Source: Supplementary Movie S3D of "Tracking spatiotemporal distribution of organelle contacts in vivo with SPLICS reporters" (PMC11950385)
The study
The authors use SPLICS, split-GFP reporters that become fluorescent where two organelle membranes lie close together, to film four kinds of contact site in zebrafish Rohon-Beard neurons, Drosophila wing neurons and mouse motor neuron-like cells.

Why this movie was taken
It belongs to the time-lapse set in mouse NSC-34 cells, transfected with one SPLICS reporter and differentiated into motor neuron-like cells for 48 h with low serum and retinoic acid. The reporter here should be the short-range one for contacts between the endoplasmic reticulum and the plasma membrane (ER-PM); this is inferred from matching the movie letter to the figure panel, as the caption does not say. Axons were recorded live by confocal microscopy (63x objective). Single panel, one channel, shown in yellow, which is presumably the reconstituted SPLICS signal; the paper describes it as dotted. 24 frames; the methods give an interval of less than 6 s for 2 min. No clock or scale bar is printed.

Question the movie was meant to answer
How do the reporter-marked contact sites in the axon behave over time, and do any of them change position?

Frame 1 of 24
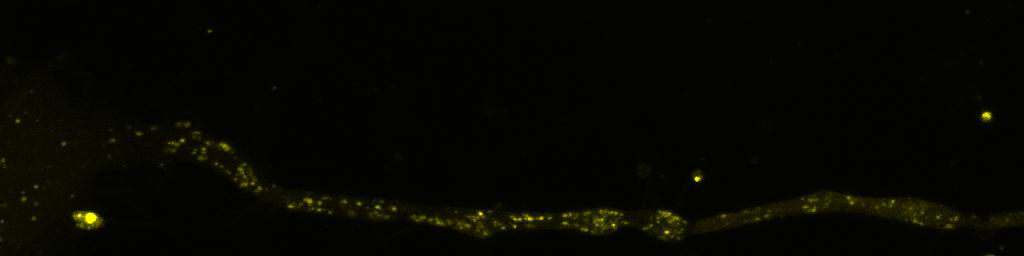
An NSC-34 motor neuron-like cell extends a long axon. In other neurons, narrow smooth ER tubules run through the axon, and where ER meets the plasma membrane the gap is about 10–30 nm (PMC8507493), held by protein tethers that allow lipid transfer and refilling of ER calcium stores. If this is the ER-PM reporter, as inferred, each membrane carries one part of a split fluorescent protein, which lights up only where the parts meet. Assembled parts separate slowly (PMC5988678), so the movie should report where contacts sit and whether they move better than how fast they dissolve.

The axon already holds many discrete SPLICS dots. They crowd several swellings and line the narrower shaft between them, whereas the stretch beyond the last crowded swelling has fewer dots over a more diffuse signal. Such density is not a given: in a worm motor neuron, ER-PM contacts are mostly absent from the axon (PMC8507493). The swellings probably hold more ER and membrane, though greater thickness alone would put more dots in view. The broad, dim cell region at one end, possibly the cell body or a flattened neighbour, carries only scattered dots. The intensely bright compact body beside it is too large for a single contact and is probably a cell fragment or reporter aggregate. One frame cannot show which dots are anchored and which travel.

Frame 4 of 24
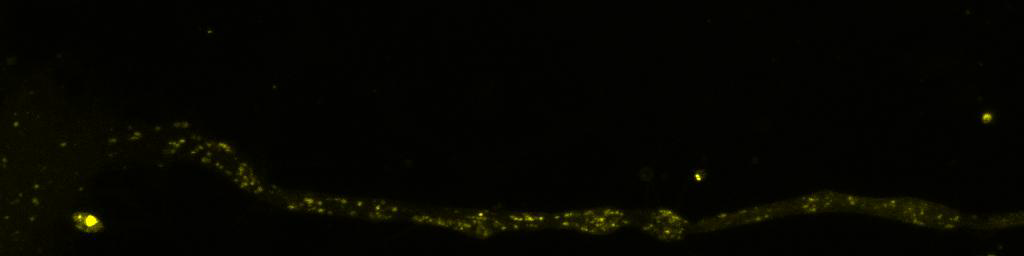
The axon keeps most of its SPLICS dots in place over these roughly 15 seconds. The crowded swellings and the shaft between them hold nearly the same dot patterns, as expected if ER tethered to the plasma membrane forms a stable lattice. The shaft is not entirely still: before the first swelling, one elongated mark slides about two dot widths away from the broad cell region and draws out into a streak that reaches the next dot, which stays put.

Where the axon meets the broad cell region, at least one dot probably travels the other way, toward that region. A dot there weakens at its original place, an elongated streak then appears nearer the broad region, and a new dot now sits beside a stationary one further along. Linking these into one track is an inference. The streak suggests rapid movement during the scan or an elongated carrier, and the directed path suggests motor-driven transport along microtubules. The dot could be a contact carried with a moving ER tubule, or reporter on an endosome or lysosome, which seems at least as likely because a tethered ER-PM contact should not move so fast.

The compact body shifts slightly while nearby dots stay fixed, so it is probably only loosely attached.

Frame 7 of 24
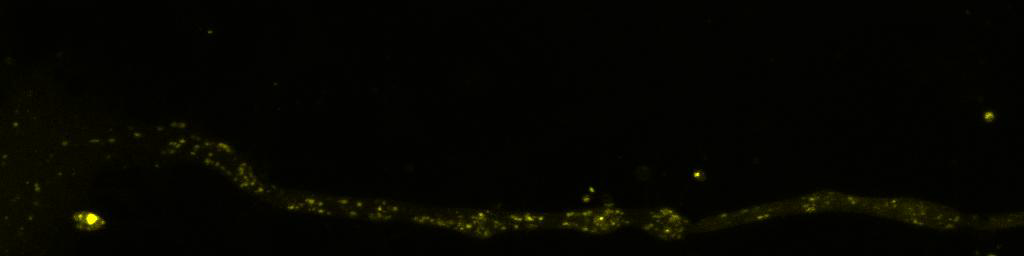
A single SPLICS-positive dot keeps travelling where the axon meets the broad cell region, which strengthens the earlier track. It leaves the stationary dot it had been beside, merges briefly with a second fixed dot, and emerges on the far side as a short streak. Its first step is about four dot widths and the next two are shorter, two to three dot widths each, so it slows as it passes the fixed dot. Every step points toward the broad region, as expected of motor-driven transport along microtubules rather than diffusion. If that region is the cell body, the transport is retrograde, probably by dynein. The fixed dot stays behind, so the mover passes it without lasting capture.

Inside the broad region, another dot moves more slowly until it nearly touches a stationary neighbour. This is a close approach; fusion is not shown.

Most axonal dots hold their pattern, so anchored contacts and a few mobile carriers coexist. One dot in the middle swelling brightens further, reaching about twice its starting level while the rest of the axon fades; movement into focus, or two close dots converging, could both explain this. Spots newly visible outside that swelling are probably drifting debris, since no frame shows them leaving the axon.

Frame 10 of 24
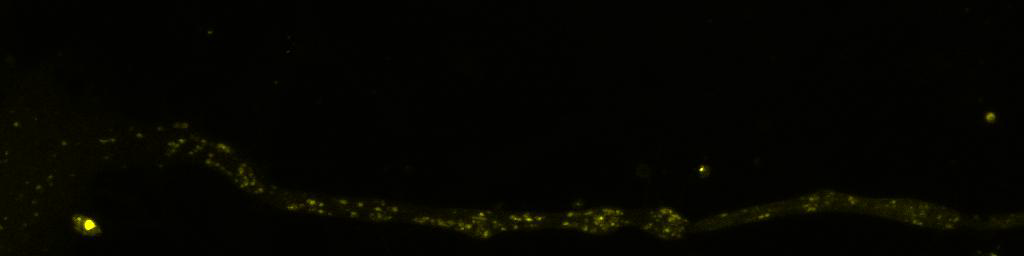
The mobile SPLICS carriers now reverse, so their transport is bidirectional and not steadily directed toward the broad cell region. The carrier that had passed the second fixed dot comes back toward the axon and slows until it touches that dot. Because it stays elongated while nearly stopped, its shape is not just scan blur. It is probably a short tubule, either mobile ER or a tubular endosome. Just ahead of it, another dot moves into the broad region over two frames, then appears to jump back. Such reversals suggest competition between dynein and kinesin, or a carrier on an elastic tether.

Deeper inside, the nearly touching pair separates: one dot moves toward the axon side and then almost stops, while the other barely shifts. The pair had therefore not fused.

Along the swellings and shaft, most dots remain in place, consistent with anchored ER-PM contacts. The spots outside the middle swelling rearrange and fade, supporting debris.

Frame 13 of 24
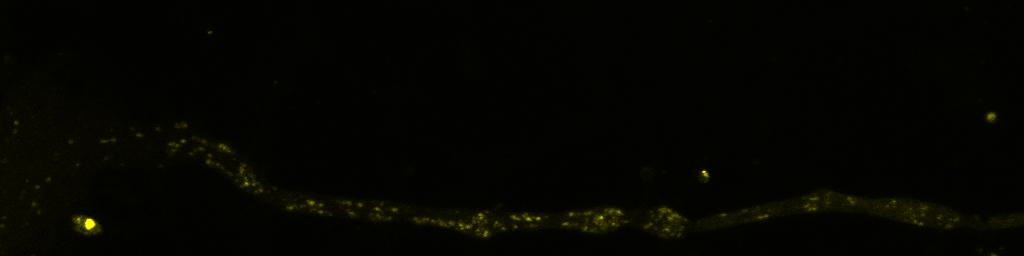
The SPLICS carriers where the axon meets the broad region mostly stall over these roughly 15 seconds. The elongated carrier stays beside the fixed dot it had returned to, so its pause lasts several frames, as if docked to a local structure or held by balanced motors. Its nearly unchanged length at rest supports a tubule. The dot ahead of it creeps back toward the axon, then almost stops. Such slow return fits an elastic tether or opposing motors better than a free run along a microtubule.

Two dimmer dots in the broad region do move. At its far edge, one probably climbs toward a fixed neighbour and halts just short of it. On the axon side, another that had hardly moved begins to creep toward the line of dots leading into the axon.

The swellings and shaft keep most of their dot pattern, including the brightened dot in the middle swelling, so anchored contacts persist. Near the end of the axon's curve, one fixed dot almost doubles in brightness while its surroundings fade, which could be fresh reporter assembly, merging dots or movement into focus. Outside the middle swelling, bright spots appear, number four in one frame, then vanish. With no matching loss from the axon, they are probably drifting debris, and one particle could be recorded more than once during scanning.

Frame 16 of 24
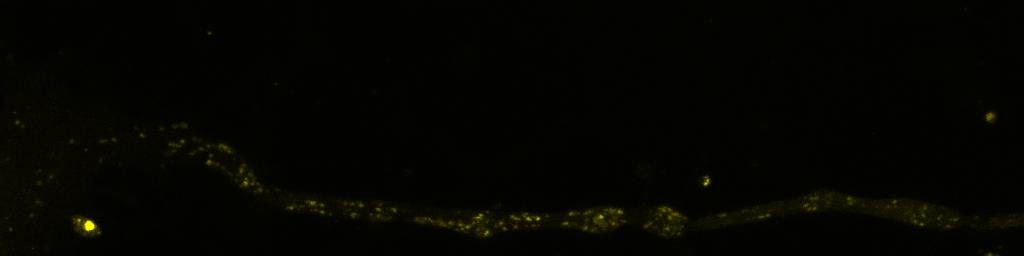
Mobile SPLICS carriers in the broad cell region now move independently while the earlier movers stay parked. The dim dot that had begun to creep runs along a nearly straight path toward the line of dots leading into the axon. Its middle step is the longest, about two dot widths and nearly half the distance, with shorter steps on either side, which fits a short motor-driven run better than free diffusion.

Deeper inside, one dot first closes on a nearly still neighbour, then that neighbour shifts away toward the axon side, so movement of the whole cell cannot explain both. At the far edge, the dim dot that had halted near a fixed neighbour slips around it at nearly constant distance. It could be held on a short tether or simply be passing.

The elongated carrier remains beside its fixed dot, extending its pause to roughly 30 seconds and favouring docking over a brief motor stall.

The axon itself now shows local rearrangement. In the shaft before the first swelling, one elongated mark resolves into separate dots, the leading one edging away from the broad region toward its neighbour. Just beyond that swelling, another dot starts to creep the same way past fixed dots. Elsewhere the swellings and shaft keep their pattern, so most axonal contacts remain anchored. Beyond the last swelling, one external particle jiggles without travelling, as loosely held debris would.

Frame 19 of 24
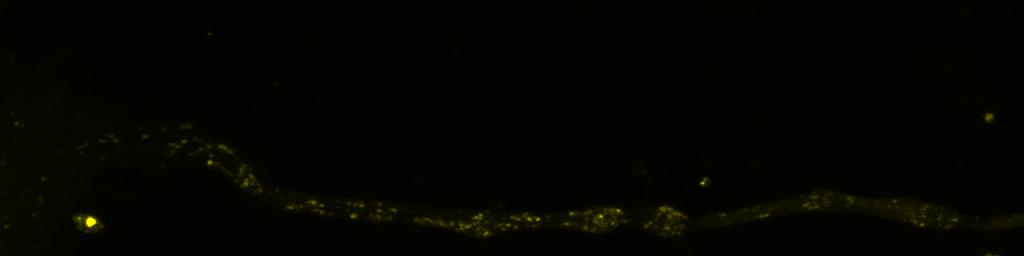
Several SPLICS carriers now run from the broad cell region toward the axon, apparently along shared routes. The dot that had waited ahead of the parked elongated carrier shifts slightly, then surges as a streak alongside it and ends just past it, next to the fixed dot. The elongated carrier stays put, extending its pause to about 45 seconds, so the nearby path is open and local docking explains the pause better than a general block.

Deeper inside, two dots probably leave a cluster and follow one another along a nearly straight line the same way, although the large steps make their identities uncertain. Their neighbours hardly move, which rules out whole-cell drift and favours motors on a common microtubule bundle. If the broad region is the cell body, this is anterograde transport, probably by kinesin. Such fast travel fits endosomes or mobile ER better than tethered ER-PM contacts.

Within the axon, the dot beyond the first swelling keeps creeping away from the broad region at about half a dot width per frame, passing one fixed dot. Several-fold slower than the runs at the junction, it could be a contact dragged with a growing or sliding ER tubule. In the axon's curve, a stationary dot brightens by more than half while the axon fades slightly, perhaps by new assembly or a shift into focus. Most other dots keep their pattern, so anchored contacts persist.

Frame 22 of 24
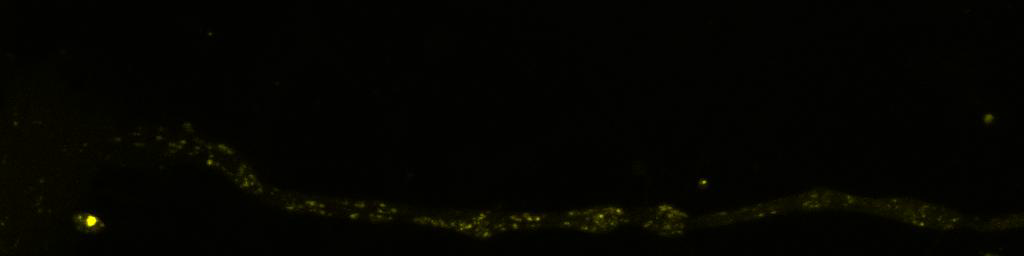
The SPLICS carriers that had gathered where the broad region meets the axon now leave it toward the axon, ending the long pause. At first the elongated carrier only closes on the fixed dot, while a small dot beside it probably drops back. Then one streak passes the fixed dot, and in the next frame two dim streaks lie side by side well ahead of it, while one dot stays at the old parking place. The streak that passes is probably the elongated carrier, leaving after nearly a minute, so its docking was reversible, although the crowding leaves identities open.

Further along, a brighter dot advances in the same direction, faster in the middle and then slower, nearing the dots at the axon entry. Fixed dots behind these movers stay nearly in place, arguing for motor transport, probably kinesin-driven if the broad region is the cell body.

Movement in the same direction also occurs inside the axon. Beyond the last swelling, one of two adjacent dots moves off along the axon and opens a gap of about three dot widths while its partner stays behind. Past the first swelling, the slow dot keeps creeping and draws level with another fixed dot. The rest of the swellings and shaft largely keep their dot pattern, so anchored contacts still outnumber mobile carriers.

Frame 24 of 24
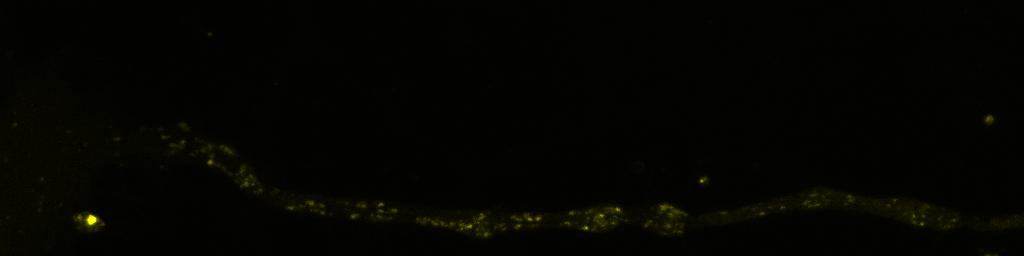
The SPLICS carriers that left the junction with the broad cell region have cleared it, while the dot at their old parking place stays put, as an anchored site would. The leading streaks disappear within one frame. A dim dot further along may be one of them, but it too can no longer be separated in the last frame. The carriers may have joined the crowded dots at the axon entry or left the focal plane, so their arrival is not shown.

The brighter dot ahead of them creeps toward the axon in small, even steps, now slower than its earlier run. Inside the axon, the dot that left its partner beyond the last swelling runs on, widening the gap to about five dot widths, and the slow dot past the first swelling moves beyond the fixed dot it had reached. A dot in the middle swelling about doubles in brightness, by assembly or focus.

Otherwise the swellings and shaft end with largely the dot pattern they had at the start. The last swelling and the stretch beyond have bowed sideways by one to one and a half dot widths since the start, carrying their dots as a block, as sites fixed to the axon's own structure would be. Most marked sites are therefore stable, consistent with tethered ER-PM contacts, and a minority travel, pause and reverse. Whether those movers are true contacts, or reporter carried on endosomes or mobile ER, would need a second organelle marker.

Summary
If the inferred label is right, SPLICS dots mark places where ER and plasma membrane lie close enough for the split reporter to assemble. In other cells, tethers at such contacts support lipid transfer and calcium-store refilling. Throughout the roughly two minutes, the swellings and shaft of this axon keep largely the same dot pattern, consistent with anchored contacts.

A minority of dots travel. The fast movers lie where the axon meets the broad region (possibly the cell body). At about 15–30 s, one probable carrier moves toward that region and passes a fixed dot. By 45 s it reverses, then parks beside that dot. At 75–90 s, other dots run toward the axon, and by about 105 s the parked group departs, probably including the elongated carrier. The leading carriers are lost from view by 115 s. Inside the axon, a few dots also move, all away from the broad region and mostly more slowly.

Fast, directed, reversible runs suggest microtubule motors. Signal dims smoothly by about 40–50% in the axon, in the broad region and in the separate compact body alike, so general fading is mainly bleaching and cannot be read as contact loss.

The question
The movie answers this partly. Most reporter-marked sites in the axon hold position: the swellings and shaft have nearly the same pattern in frames 1, 13 and 24, apart from small shifts of whole segments as the axon bends. Some dots do change position. At the junction, frames 4–7 show travel toward the broad region, 7–10 a reversal, 10–19 a long pause, and 16–24 movement toward the axon. In the axon, one dot past the first swelling creeps about five dot widths in frames 13–24, passing fixed dots at roughly half a dot width per frame. Beyond the last swelling, one of two adjacent dots leaves its partner in frames 20–24, and before the first swelling marks slide and split in frames 1–4 and 12–17. Still neighbours rule out whole-cell drift.

A few stationary axonal dots brighten while everything else fades, which could be new assembly, merging or focus. Sampling every 5 s or so makes some tracks uncertain, and short moves in the crowded swellings could be missed. The movie cannot show whether movers are true ER-PM contacts, or how often contacts form or dissolve.

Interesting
1. The elongated carrier parks beside a fixed dot for nearly a minute while another dot passes, then probably leaves. The fixed site might be a docking point. Confidence is moderate for the pause, low for docking. Faster imaging with ER, endosome and microtubule markers could test how often carriers stop at fixed dots.

2. At the junction, early travel runs toward the broad region, whereas later runs mostly go toward the axon, sometimes with several dots together; the few movers inside the axon all go away from the broad region. This could reflect shared tracks, a change in motor balance, or two classes of mover, since one axonal dot is several-fold slower than the junction carriers. Few movers were seen, so confidence is low. Longer movies with kinesin or dynein inhibition, and nocodazole to depolymerise microtubules, would test it.

3. Dots crowd the swellings, but beyond the last one the signal turns more diffuse with fewer dots. The swellings may concentrate ER, or the far stretch may be a different process or contain unassembled-site background. The pattern is clear; its cause is not. ER and membrane markers, with dot counts per membrane area, would separate true enrichment from thickness.

